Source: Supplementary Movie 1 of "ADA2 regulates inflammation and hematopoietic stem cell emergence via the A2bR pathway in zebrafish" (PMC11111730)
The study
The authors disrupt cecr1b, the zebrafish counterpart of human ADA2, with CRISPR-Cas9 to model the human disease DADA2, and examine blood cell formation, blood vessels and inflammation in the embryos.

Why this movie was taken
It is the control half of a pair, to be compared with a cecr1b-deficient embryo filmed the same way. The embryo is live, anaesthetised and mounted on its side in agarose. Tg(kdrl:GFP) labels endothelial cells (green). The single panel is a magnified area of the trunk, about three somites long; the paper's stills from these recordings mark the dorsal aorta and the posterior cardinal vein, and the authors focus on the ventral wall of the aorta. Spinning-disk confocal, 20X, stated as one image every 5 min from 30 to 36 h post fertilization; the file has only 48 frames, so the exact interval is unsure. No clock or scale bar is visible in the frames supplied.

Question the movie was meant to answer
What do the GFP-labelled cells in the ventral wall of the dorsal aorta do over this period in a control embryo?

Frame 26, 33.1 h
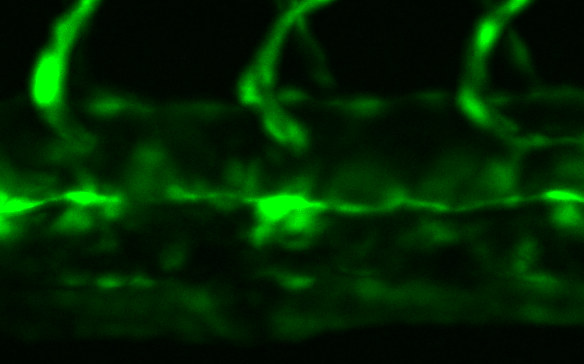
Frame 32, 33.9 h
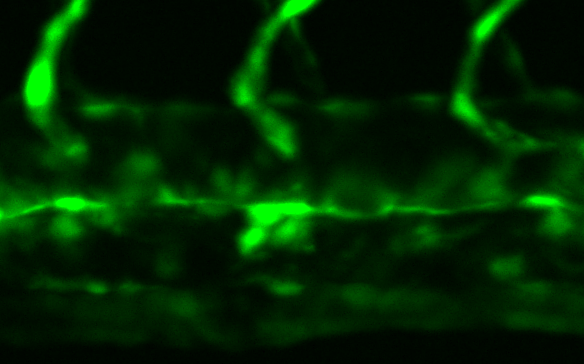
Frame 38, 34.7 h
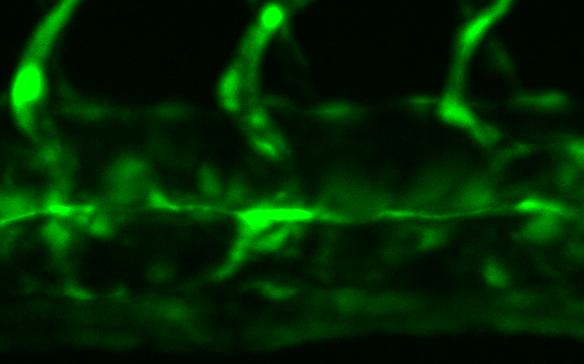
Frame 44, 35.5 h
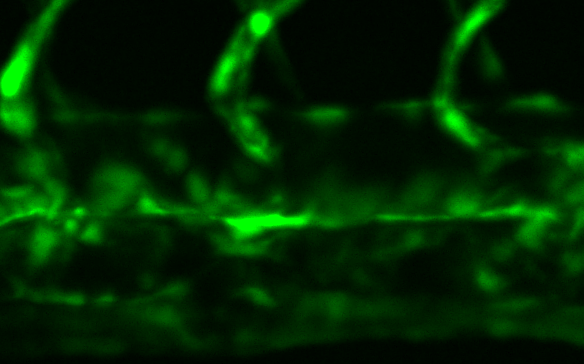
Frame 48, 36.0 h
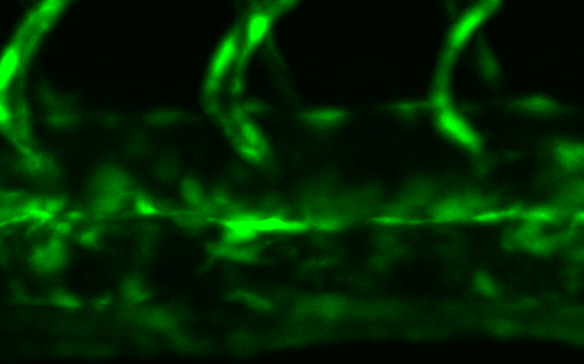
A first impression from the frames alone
A second and possibly better emergence candidate: the floor spindle loses its bright body as the rounded cell beneath it drops away. Frames: from 30 h a triangular labelled body hangs under the bright floor spindle, with its apex at the spindle. The spindle stays compact and bright until about 34.7 h. By about 35.0 h it is a thin strip ending in a bead, and a bright rounded cell lies roughly halfway to the lower row. Knowledge: in the endothelial-to-hematopoietic transition a cell bulges away from the lumen while a luminal strip still ties it into the floor. Inference: strip and hanging body may be one cell, already bent at 30 h and released at about 34.8-35.0 h. My notes treated the lower body as a separate cell whose exit was not filmed, and that reading may be wrong. A depth shift, or a vein-derived cell passing below, remains possible.

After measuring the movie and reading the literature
Aorta floor cell dims; cell below stays attached
In one normal zebrafish embryo, one bright cell in the floor of the main artery shrinks to a thin strip and a few beads around 35 hours, while the rounded body under it dips down briefly and comes back, so a cell leaving the artery wall is possible but its release is not shown.

The first reader proposed that a floor cell of the aorta and the body beneath it are one blood stem cell precursor, released at about 35 h. The test that matters most came out against release: the body comes back. The test for one cell or two, depth slices or a membrane label, cannot be run on this movie.

What is seen, at one site in one embryo: a triangular body lies under the left spindle from the start, and at frame 40 (35.0 h) the spindle is a thin strip ending in a bead, with a rounded body well below. Bright spindle area falls from 747 to 88 pixels between frames 2 and 42, while the middle spindle falls only from 995 to 830; so 1 of 2 measured spindles collapses. It was not steady until 34.7 h, having lost over half its area by frame 38, and some brightness returns by frame 48.

The body's peak lies 26 px below the floor at frame 38, 45 px at frame 40 and 26 px again at frame 44. It later curves round a dark hole and is still under the same floor site at the end. Field jumps are too small to cause the dip. The lower row rises toward the body at frames 38-41, so contact with the vein wall is possible.

A dip separates spindle and body in 46 of 47 usable frames, though it nearly vanishes at frames 27-30. The spindle is saturated, so signal passing into the body cannot be measured. Shared timing near frame 40 is a single coincidence. I put one emerging cell at about 45% and two cells at about 35%; blood fate and mechanism are untested.

In the cecr1b-deficient movie, 0 of 3 bright floor cells repeat the sequence. There is no second control movie.

The paper uses this recording to show normal budding, but its control arrowheads follow the middle cell. Bending, luminal narrowing, a last foot and movement before exit are already described in PMC6105311, so if the reader is right this is one more example of a known process.

One odd detail remains. Beads appear from frames 36-37, and local peaks rise from 2 to 7 by frame 44, with a detector that also finds the mutant's fragmentation (2-4 rising to 9). The same control box also held 4 peaks at the start, the count includes floor and body, and about three are true beads. The paper treats breaking into pieces as a feature of cecr1b loss; one ambiguous control site does not challenge that.

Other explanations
1. Two cells: a floor cell that thins or remodels, and a separate sub-aortic or vein-roof cell that moves (about 35%). For: separate maxima in 46 of 47 frames; the lower-row piece rises toward the body at f38-41, as if body and vein wall were connected; the body stays at the same site. Against: near merging at f27-30 and the timing overlap at f40, which is a single coincidence.
2. Depth shift, or another cell crossing this depth at f40 (about 10% as main cause). For: the excursion peaks in one frame; the floor patch brightens again by f48; only a 2D view exists. Against: f39-43 form a graded sequence, the middle spindle does not collapse, and local field steps at f40 are small.
3. Fragmentation or death of the floor cell in a control (about 10%). For: peak count rises from 2 (f22-34) to 7 (f44), and the compact pieces persist to f48. Against: about three true beads, larger than the LoF specks by eye; the box also held 4 peaks at f2-6; LoF reaches 9; no spreading debris; folding or pinching gives the same picture.

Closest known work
Nearest, PMC6105311 (opened; passages): live kdrl:Ras-mCherry/kdrl:eGFP imaging from 48 hpf. Same: emerging cells bend into the sub-aortic space, luminal length narrows then falls steeply before release, a transient foot remains, extensions appear hours before exit; average time to exit from the cup stage 5.48 h (n = 66). It also reports two released cells bursting in an embryo without heartbeat. Differs: membrane and z data, cell continuity shown, later stage. Left as new: at most one unannotated control site with a dip-and-return and about three beads, neither explained.
PMC11136496 (opened; passages): the polarised emergence type keeps an invaginated luminal membrane and a vacuole-like cavity while touching the floor. The dark hole at f45-46 resembles this only in outline. Differs: polarity reporter, 54-55 hpf examples.
PMC11111730 (source, opened): a different cell of the same recording.
PMC8085226 (abstract only): model of aorta shape change; not this event.
Kissa and Herbomel 2010, the original description, is cited in these papers but was not found by search and not opened.

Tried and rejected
Release as a shown event: rejected, body returns by f44. Bleaching or display change as sole cause: rejected, middle spindle keeps about 83% of its bright area. Repeated or spliced frames: none found except blank frame 1. Automatic body tracker: jumped between objects after f18, discarded; hand-placed axes used instead. Whole-field drift: two methods disagree, so position was taken against the middle spindle, both placed by hand. LoG bead count missed visible beads and is not evidence; replaced by h-maxima, which detects the LoF case. Automatic listing of bright floor runs had a coding fault in its end points and was not used.

